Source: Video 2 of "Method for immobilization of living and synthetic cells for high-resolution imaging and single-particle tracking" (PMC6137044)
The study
The authors test a chemical coating of glass coverslips, APTES followed by glutaraldehyde (meant to react with amines on the cell surface), as a way to hold yeast, bacteria and synthetic lipid vesicles for microscopy.

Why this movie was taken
It compares conditions for attaching live Escherichia coli (MC1061 carrying a control ampicillin-resistance plasmid). Imaging is by transmitted white light; there is no fluorescent marker. Six labelled panels show separate fields. Top row, left to right: cells attached in 75 mM NaCl, LB (growth medium), 150 mM sorbitol, and MilliQ (pure water); these carry no coating label and are taken from the text to be APTES-glutaraldehyde glass. Bottom row, under the second and third panels: glass with APTES only, in LB and in 150 mM sorbitol. The two black corners are empty. The methods state one image every 100 ms for 50 frames; this file has 36 frames, so its exact timing is unsure. No clock or scale bar is visible.

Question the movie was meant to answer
How much do the cells move in each attaching solution and on each coating?

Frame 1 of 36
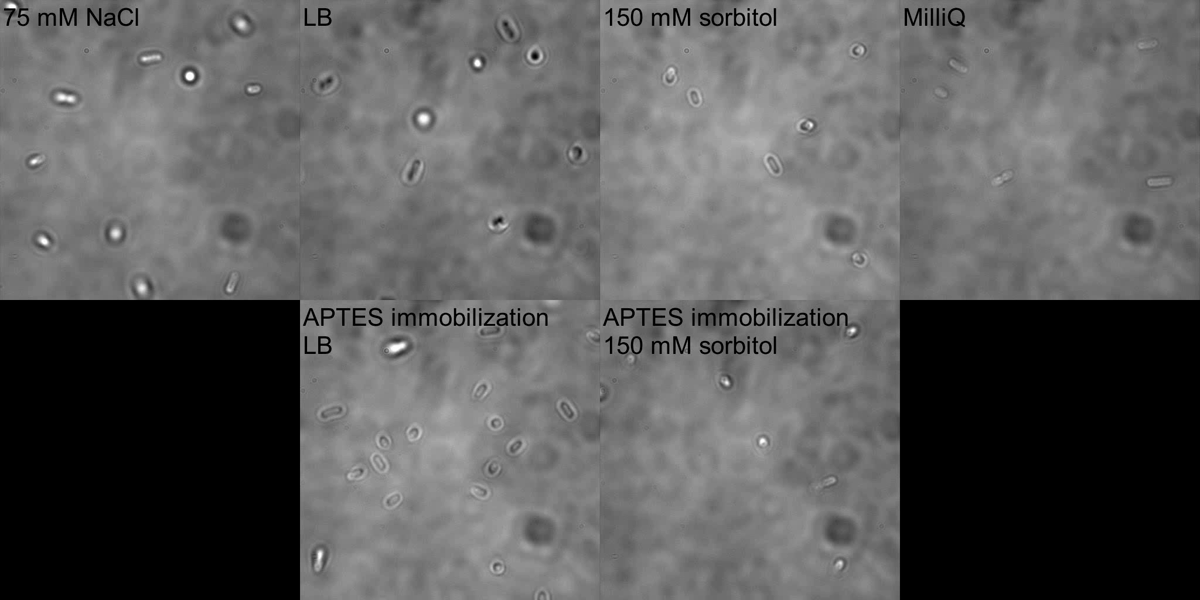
These are live Escherichia coli, rods whose outer membrane carries a net negative charge from lipopolysaccharide and also displays amines on proteins and some lipids. APTES gives the glass positively charged amines that can attract the cell electrostatically; glutaraldehyde adds aldehydes meant to bond cell-surface amines. The solution should matter: salt screens charge, LB brings both salt and free amines that could compete for aldehydes, and sorbitol roughly matches the NaCl osmotically without ions. Water leaves charge least screened but imposes a hypo-osmotic shock, which the stiff wall normally withstands. A loosely held micrometre-sized cell is jostled by solvent molecules, and any working flagella would add to this, so residual movement reports how firmly it is held.

At the start, cells lie in several poses. In MilliQ the few cells are faint, side-on rods, suggesting they lie flat near the focal plane, though water uptake or solute loss could also lower their contrast. In NaCl and LB, side-on rods mix with compact, round profiles, probably cells tilted, standing on one pole or out of focus. Sorbitol shows both forms, as do the APTES-only fields, with many flat rods in LB. Pose hints at contact area, but one frame cannot show which cells are held.

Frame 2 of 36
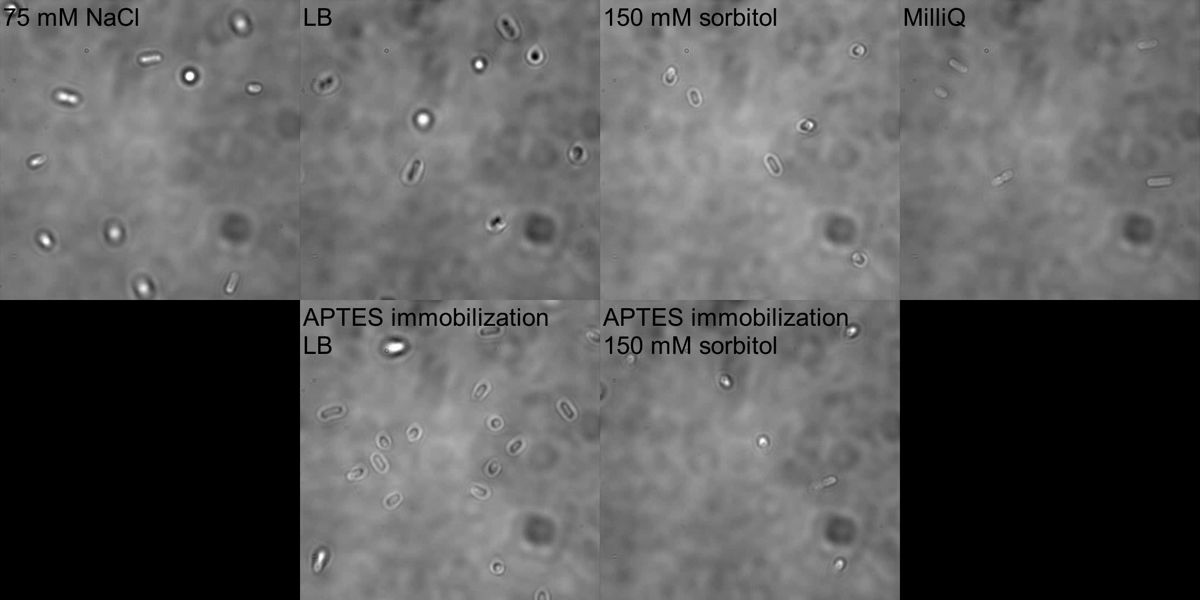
Some cells are free to wobble near the glass, and this shows most in NaCl. There, several compact, probably tilted cells shift by less than a tenth of a body length, and one also turns its long axis slightly. Neighbours move in different directions while one side-on rod in the same field does not move, so stage drift or bulk flow is unlikely. Small, uncoordinated shifts fit Brownian jostling, either of cells held at a pole or by a few contacts, or of cells that have settled without attaching; residual flagellar activity could contribute.

In LB, a couple of compact cells and the side-on rod near the top shift similarly, while the central and left-edge dark-centred rods hold still. On APTES alone in LB, the two bright, out-of-focus cells shift slightly, but the flat rods keep their place. Cells in sorbitol, on either coating, and in MilliQ show no clear movement. This fits salt weakening electrostatic attachment, with fuller side-on contact perhaps resisting rotation, but one interval cannot separate solution from pose.

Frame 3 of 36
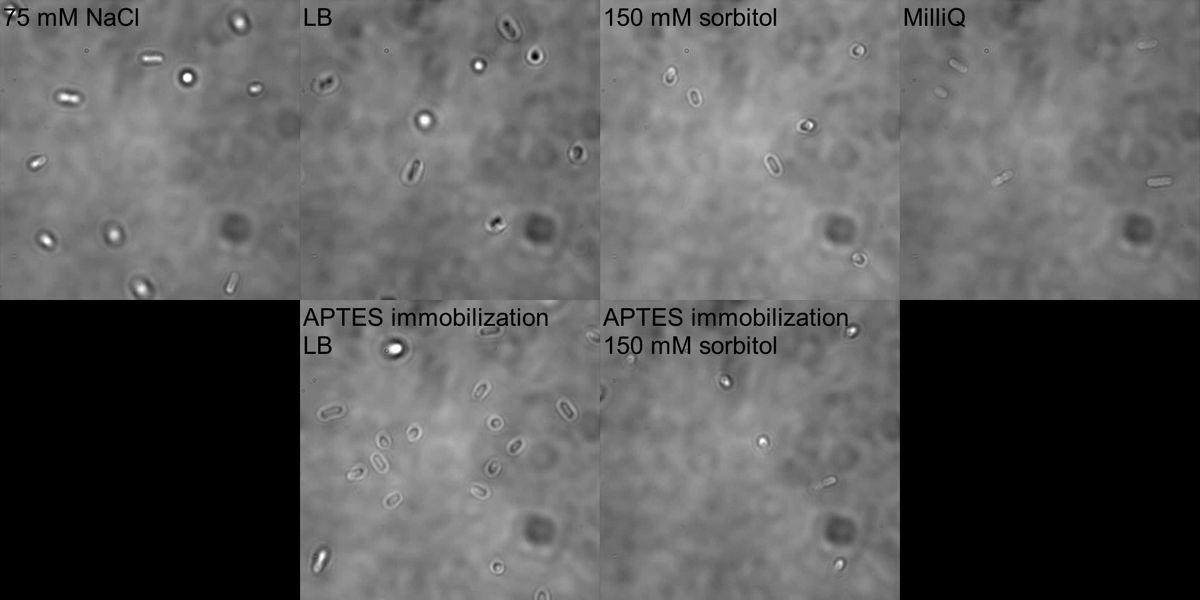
The loosely held cells are tipping as well as shifting sideways. In NaCl, one small rod's profile shortens and brightens at one end while its centre barely moves, and on APTES alone in LB the upper bright cell also becomes more compact as it shifts slightly. A rod cannot shorten this fast, so each has probably tipped its long axis toward the optical axis, as either a cell held near one pole or an unattached cell would; a focus change of that cell could add to the effect.

Other NaCl cells again make small, uncoordinated shifts, including a bright side-on rod near the top, while the thinner rod at the lower edge stays put. Lying side-on therefore does not by itself guarantee firm attachment. In LB the round, probably upright cell nudges sideways while the central and left-edge dark-centred rods hold. Cells in sorbitol on both coatings, and in MilliQ, still show no clear movement, consistent with stronger attachment at low salt, though their few cells limit the comparison.

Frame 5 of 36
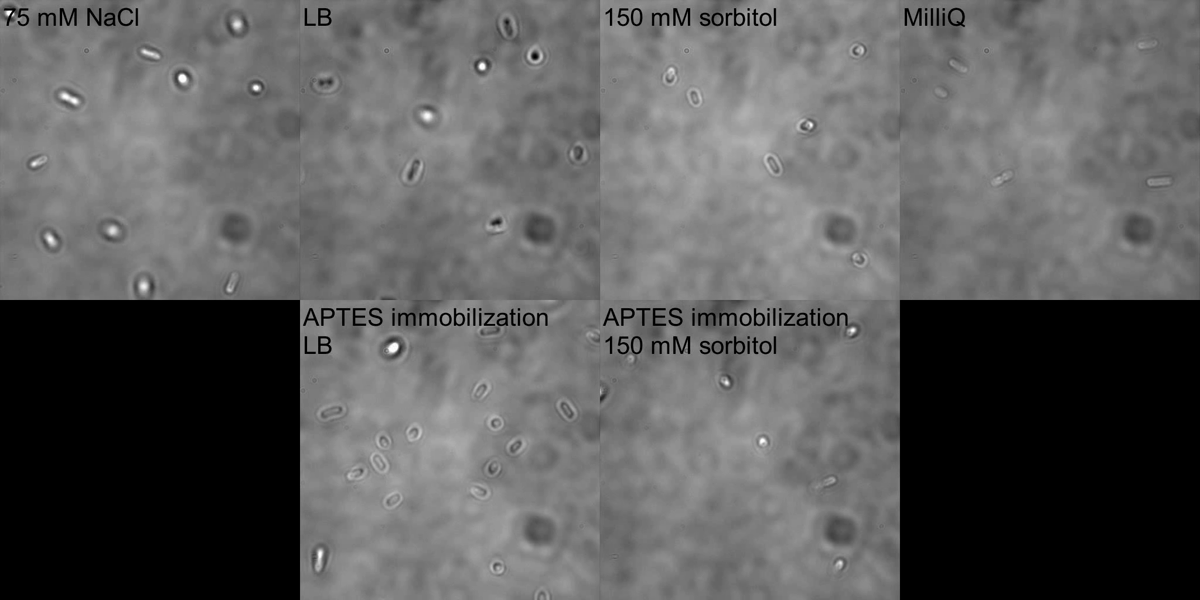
The weakly held cells are rotating in the plane of the glass and out of it while also changing place, so nothing rigid holds them along the body. In NaCl, the upper side-on rod, its round neighbour and two compact cells each shift by about a fifth of a body length, in different directions, and several rods swing their long axes. One short rod becomes almost round, as if tipping onto a pole, while the round neighbour lengthens slightly, probably tipping the other way. Turns that differ in sense suit thermal motion better than steady flagellar spinning; flexible contacts and unattached cells remain equally possible.

In LB, the dark-centred rod near the left edge turns by roughly 20 degrees about an unmoving centre, which is what a single hinge-like contact would allow; the long one near the centre still holds. A bright, round cell there shifts by a fifth of a body length and elongates, probably tilting. On APTES alone in LB, the two bright cells turn while flat rods stay fixed. Fully visible cells in sorbitol, on both coatings, and in MilliQ remain still.

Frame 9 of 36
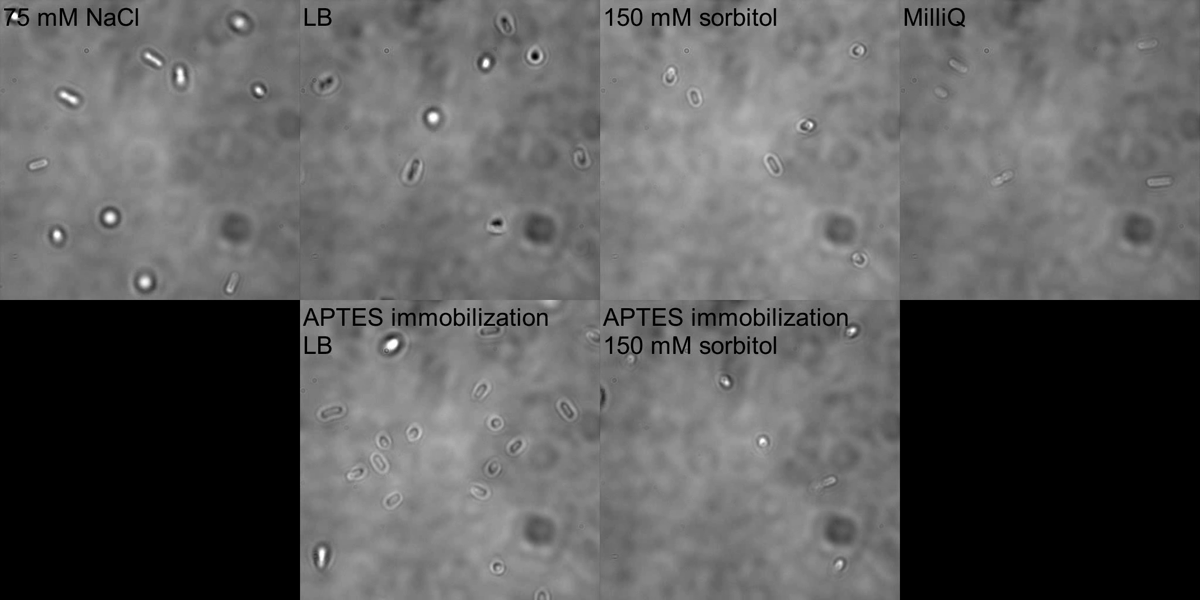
The loose cells are now travelling as well as tilting, which weakens the idea of a lasting anchor. In NaCl, one oval cell moves by more than half a body length and becomes round, a second, at the lower edge, also becomes round, and the lower-left rod shifts by a third of its length as it grows compact. A nearly round cell there lengthens overall into a rod, with a brief reversal, probably tipping toward the glass. Such irregular steps and reversals suit cells diffusing close to the surface with little or no attachment, although a long, slack tether could allow the same movement. On APTES alone in LB, the upper bright cell lengthens, then partly shortens again.

In LB, the dark-centred rod near the left edge swings back to its original angle and stays there, its centre unmoved, so it behaves as a truly hinged cell that prefers one orientation. A compact cell there lengthens, and the bright round cell drifts by about a quarter of a body length. Flat rods on APTES alone in the same medium stay still, so glutaraldehyde gives no obvious advantage here. Aldehydes may be blocked by medium amines, or glutaraldehyde may use up the positive amines that attract cells. Sorbitol and MilliQ cells remain still.

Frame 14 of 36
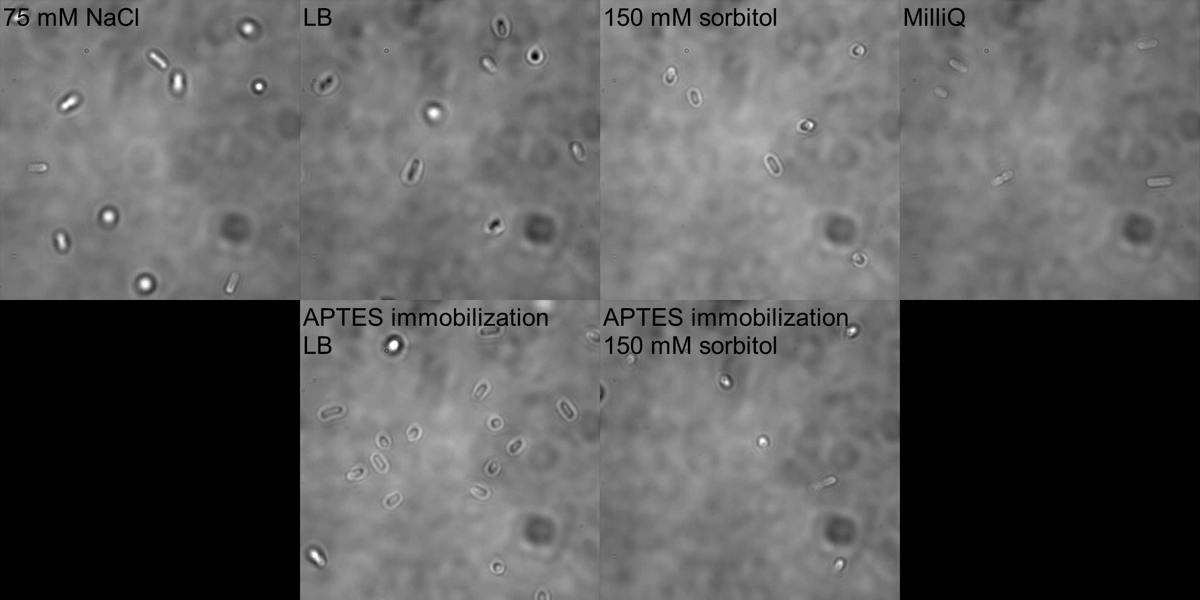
The loose cells turn and drift together, as unattached rods near a wall would. In NaCl, a bright rod swings by roughly 60 degrees in one direction while its centre shifts by a fifth of a body length. The frames appear unevenly spaced, so this interval probably lasts about 0.7 s; a free rod of about 2.5 µm would typically turn some 30 degrees in that time. The swing is therefore large but within reach of thermal rotation among many cells, more so if the rod is tilted, and needs no motor. The lower-left rod has now moved about three quarters of a body length from its start, and the uppermost cell shifts by over a third of one. On APTES alone in LB, the lower bright cell also swings and moves toward the field edge.

In LB, a bright compact cell becomes a thin, outlined rod, probably as its body tips toward the glass. The dark-centred cell lower in that field turns, the one at the far edge turns and shifts, and the rod near the top shortens, so mobility there is more widespread than first noted; the long central rod still holds. Flat rods on APTES alone in LB, and cells in sorbitol and MilliQ, stay still through the same interval, which argues against stage drift.

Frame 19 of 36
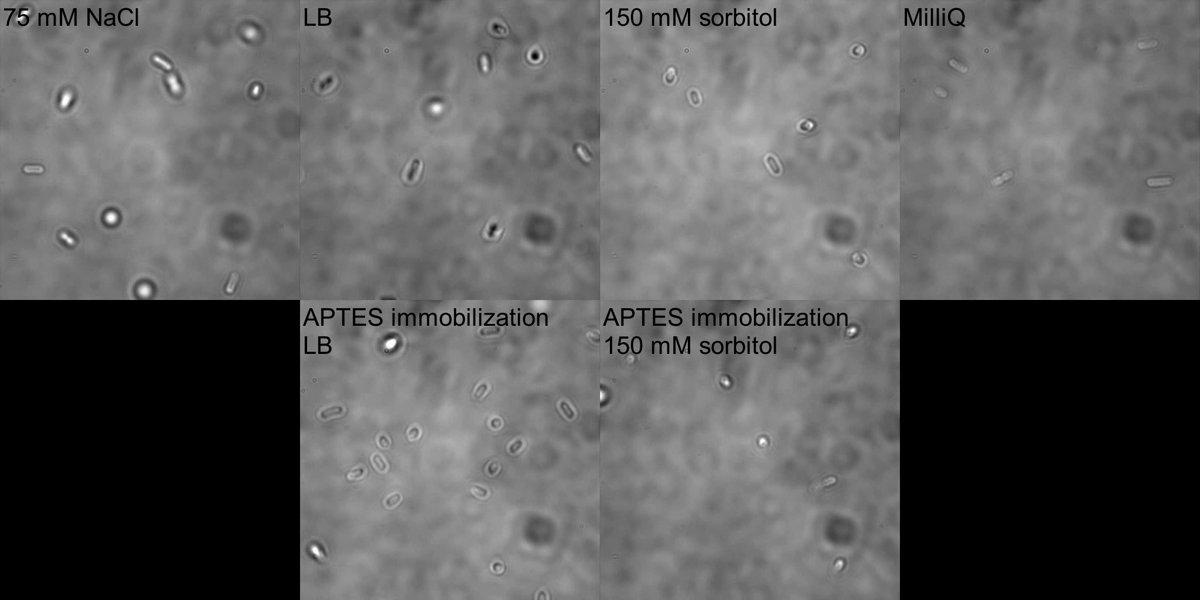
The loose cells keep turning and wandering, with no fixed points that they return to. In NaCl, the thin side-on rod at the left tips about 20 to 30 degrees, comes back level and ends about a third of a body length to one side. Two brighter rods there turn by roughly 35 degrees; the lower-left one is now nearly a body length from where it started. The lower cell of the near-touching pair lengthens and turns, probably by tilting toward the glass; it began well apart from its neighbour and has drifted up to it. Irregular turns and uncorrelated drifts are what thermal motion gives, and steady flagellar spinning has no support, since no cell completes a revolution.

In LB, the bright round cell has also drifted by two thirds of a body length, and several other cells turn in opposing senses. The long central rod, the hinged left-edge rod and a ring-shaped, probably end-on cell hold their places, so attachment varies between cells in the same medium and does not require lying flat. Flat rods on APTES alone in LB stay fixed. On APTES alone in sorbitol, a cell cut by the left edge shifts slightly, so low salt may not hold every cell; fully visible cells there, on coated glass in sorbitol and in MilliQ remain still.

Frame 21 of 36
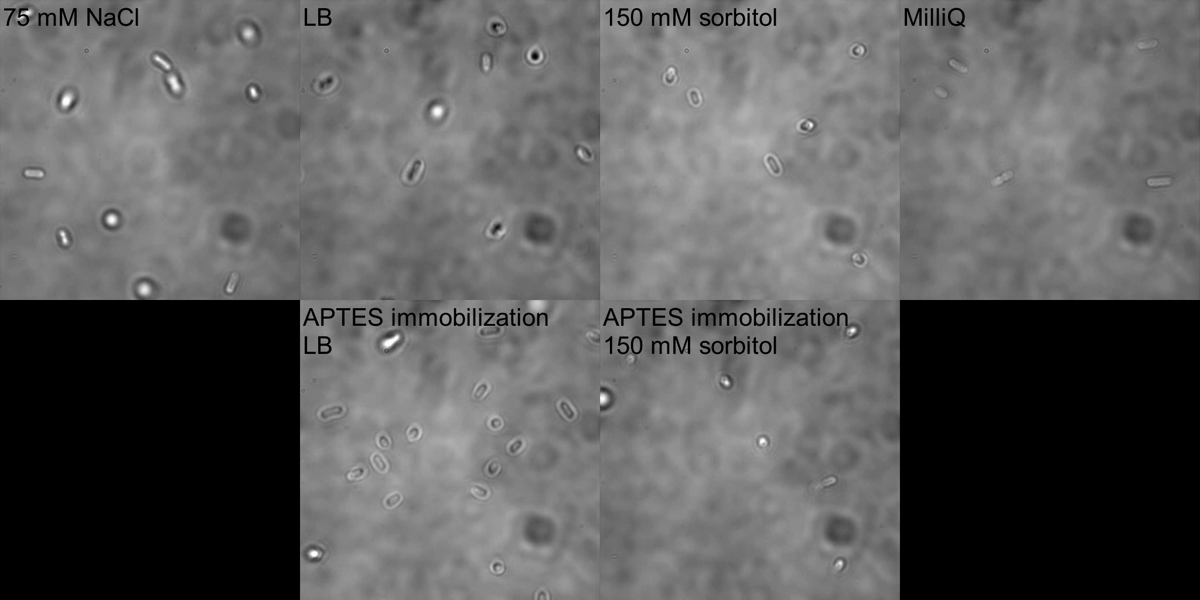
Sideways drift of the loose cells goes on over even this short interval, so their motion is not pure hinging. In NaCl, the thin side-on rod at the left shifts by roughly a sixth of its body length, mostly across its axis, with little lasting turn, and it looks brighter, probably because the body tips or lifts slightly from the glass. An unattached cell would do this; a short, compliant tether such as a flagellum, fimbria or stretch of envelope polymer could also allow it. Elsewhere in NaCl, the lower-left rod swings about 30 degrees toward upright and the small rod at the right reverses its tilt, each moving by a sixth of a body length or less.

In LB, the right-edge cell and the lower dark-centred cell become more compact, while the long central rod holds. On APTES alone in LB, the upper bright cell lengthens as the lower one shortens, so the cells are tilting independently among fixed flat rods. The edge cell on APTES in sorbitol again shifts slightly, supporting weak hold there; other sorbitol cells and those in MilliQ stay still.

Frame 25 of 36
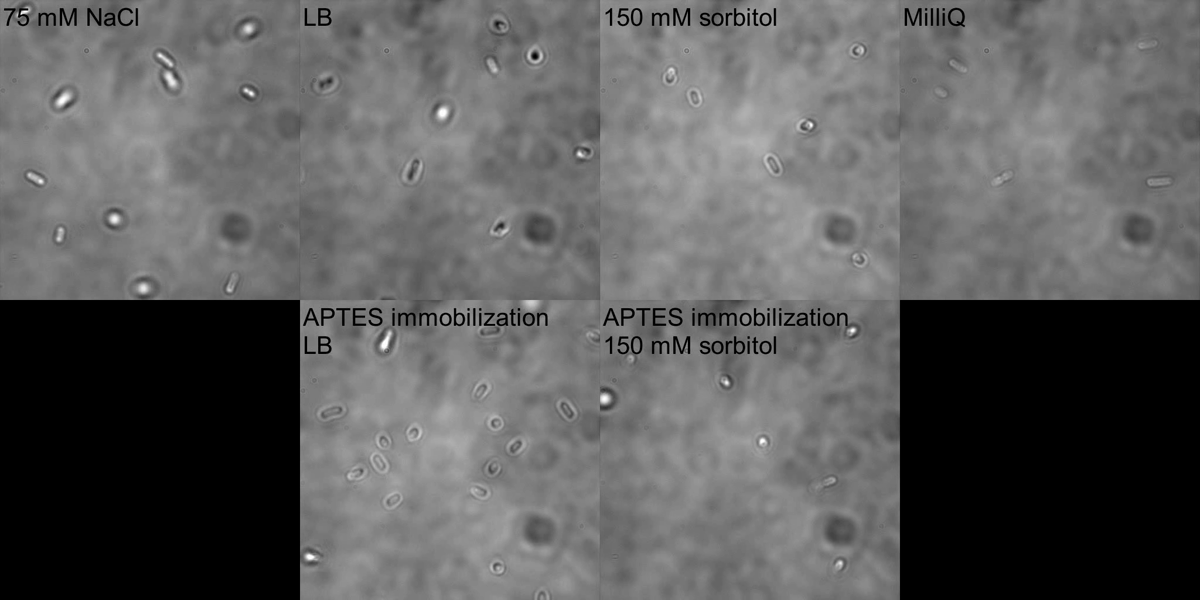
The loose cells turn with almost no angular resistance and are still moving away from where they began. This interval probably lasts about 0.5 s, in which thermal motion would turn a freely suspended rod of about 2.5 µm by roughly 25 degrees. In NaCl, the thin left-hand rod swings about 25 degrees while sliding a fifth of its length, and the lower-left rod passes through upright, so Brownian rotation of unattached or very loosely tethered cells suffices. Two compact cells there lengthen, probably tipping toward the glass. In the near-touching pair, the lower cell swings upright and then back while the upper one shifts separately, so they are not one rigid body; as they started far apart, they are neighbours that met rather than unseparated sisters.

In LB, the right-edge cell turns and then becomes compact, and the bright cell shifts by about a quarter of a body length, while the long central rod holds. On APTES alone in LB, the upper bright cell turns about 35 degrees one way and also drifts by a quarter of a body length. Flat rods there, fully visible sorbitol cells and MilliQ cells remain fixed.

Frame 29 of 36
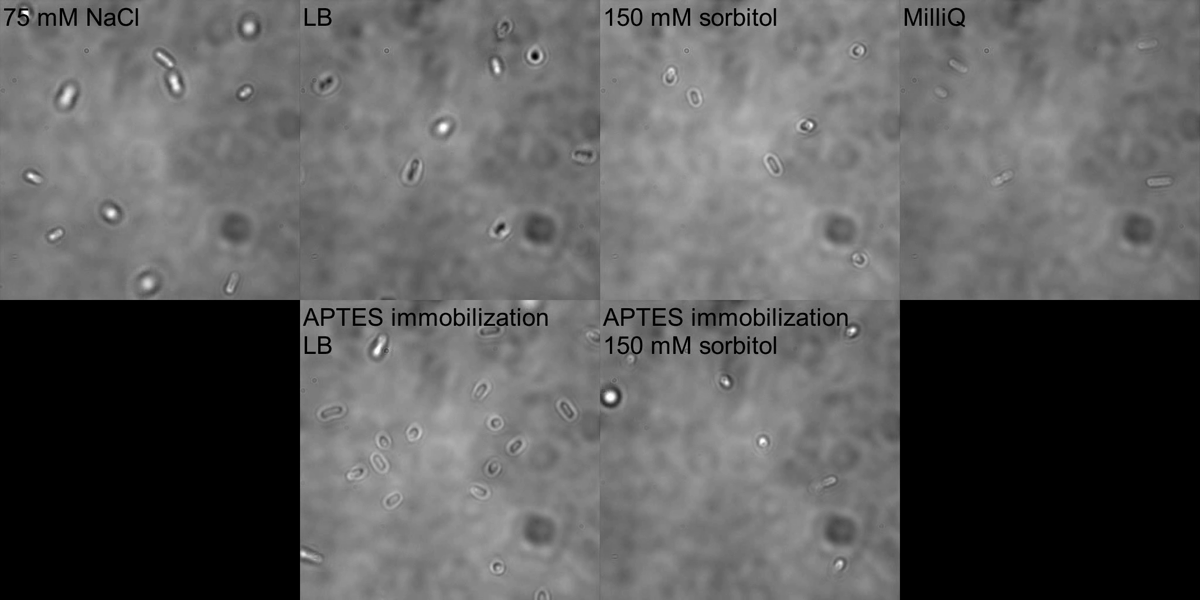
The loose cells make some large single-frame changes, which probably reflect longer gaps between frames rather than true jumps. In LB, the right-edge cell stays compact for most of the interval, then becomes a side-on rod from one frame to the next. Movement in other loose cells is also larger across this step, as expected if an image is missing; the cell has probably tipped down onto the glass in a thermal fluctuation over about 0.2 s. The bright cell there drifts one way by over half a body length while the long central rod holds, which fits an unattached cell better than one leaning over an anchor.

In NaCl, the small right-hand rod swings about 60 degrees and the lower-left rod turns mostly at the same last step, while the uppermost cell becomes round, probably tipping onto a pole. On APTES alone in LB, the upper bright cell drifts by about two fifths of a body length, and the lower one thins into a side-on rod partly across the field edge.

On APTES alone in sorbitol, the round edge cell drifts further into view, confirming weak hold there. Cells on coated glass in sorbitol and in MilliQ stay fixed.

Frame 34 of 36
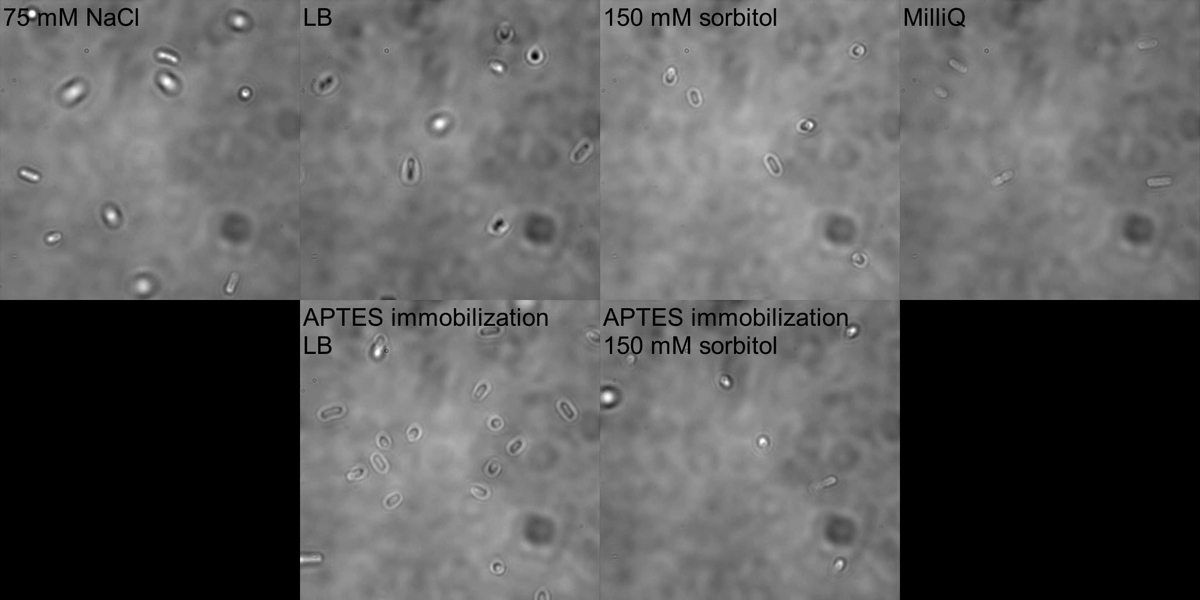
Even the rods that seemed secure in LB are held by contacts that can yield: the long central rod, which earlier notes described as holding, turns by roughly 15 to 20 degrees while its centre moves only a tenth of a body length, so it is probably still held at a point. At the right edge of that field, the newly side-on cell swings about 50 degrees in one direction. Over an interval of probably 0.7 s, that is a little under twice the typical free thermal turn for a rod this size, so a Brownian excursion is enough and no motor is needed.

In NaCl, the small right-hand rod becomes round, probably tipping onto a pole, and the thin left-hand rod levels and then tilts back. The near-touching pair separates as each turns independently and the lower one moves off by nearly a third of a body length. The bright left-hand rod drifts by a similar distance. On APTES alone in LB, the upper bright cell shortens while flat rods stay fixed. The round edge cell on APTES in sorbitol wobbles back toward the edge, a reversal that free diffusion gives as readily as a tether. Coated-sorbitol and MilliQ cells remain still.

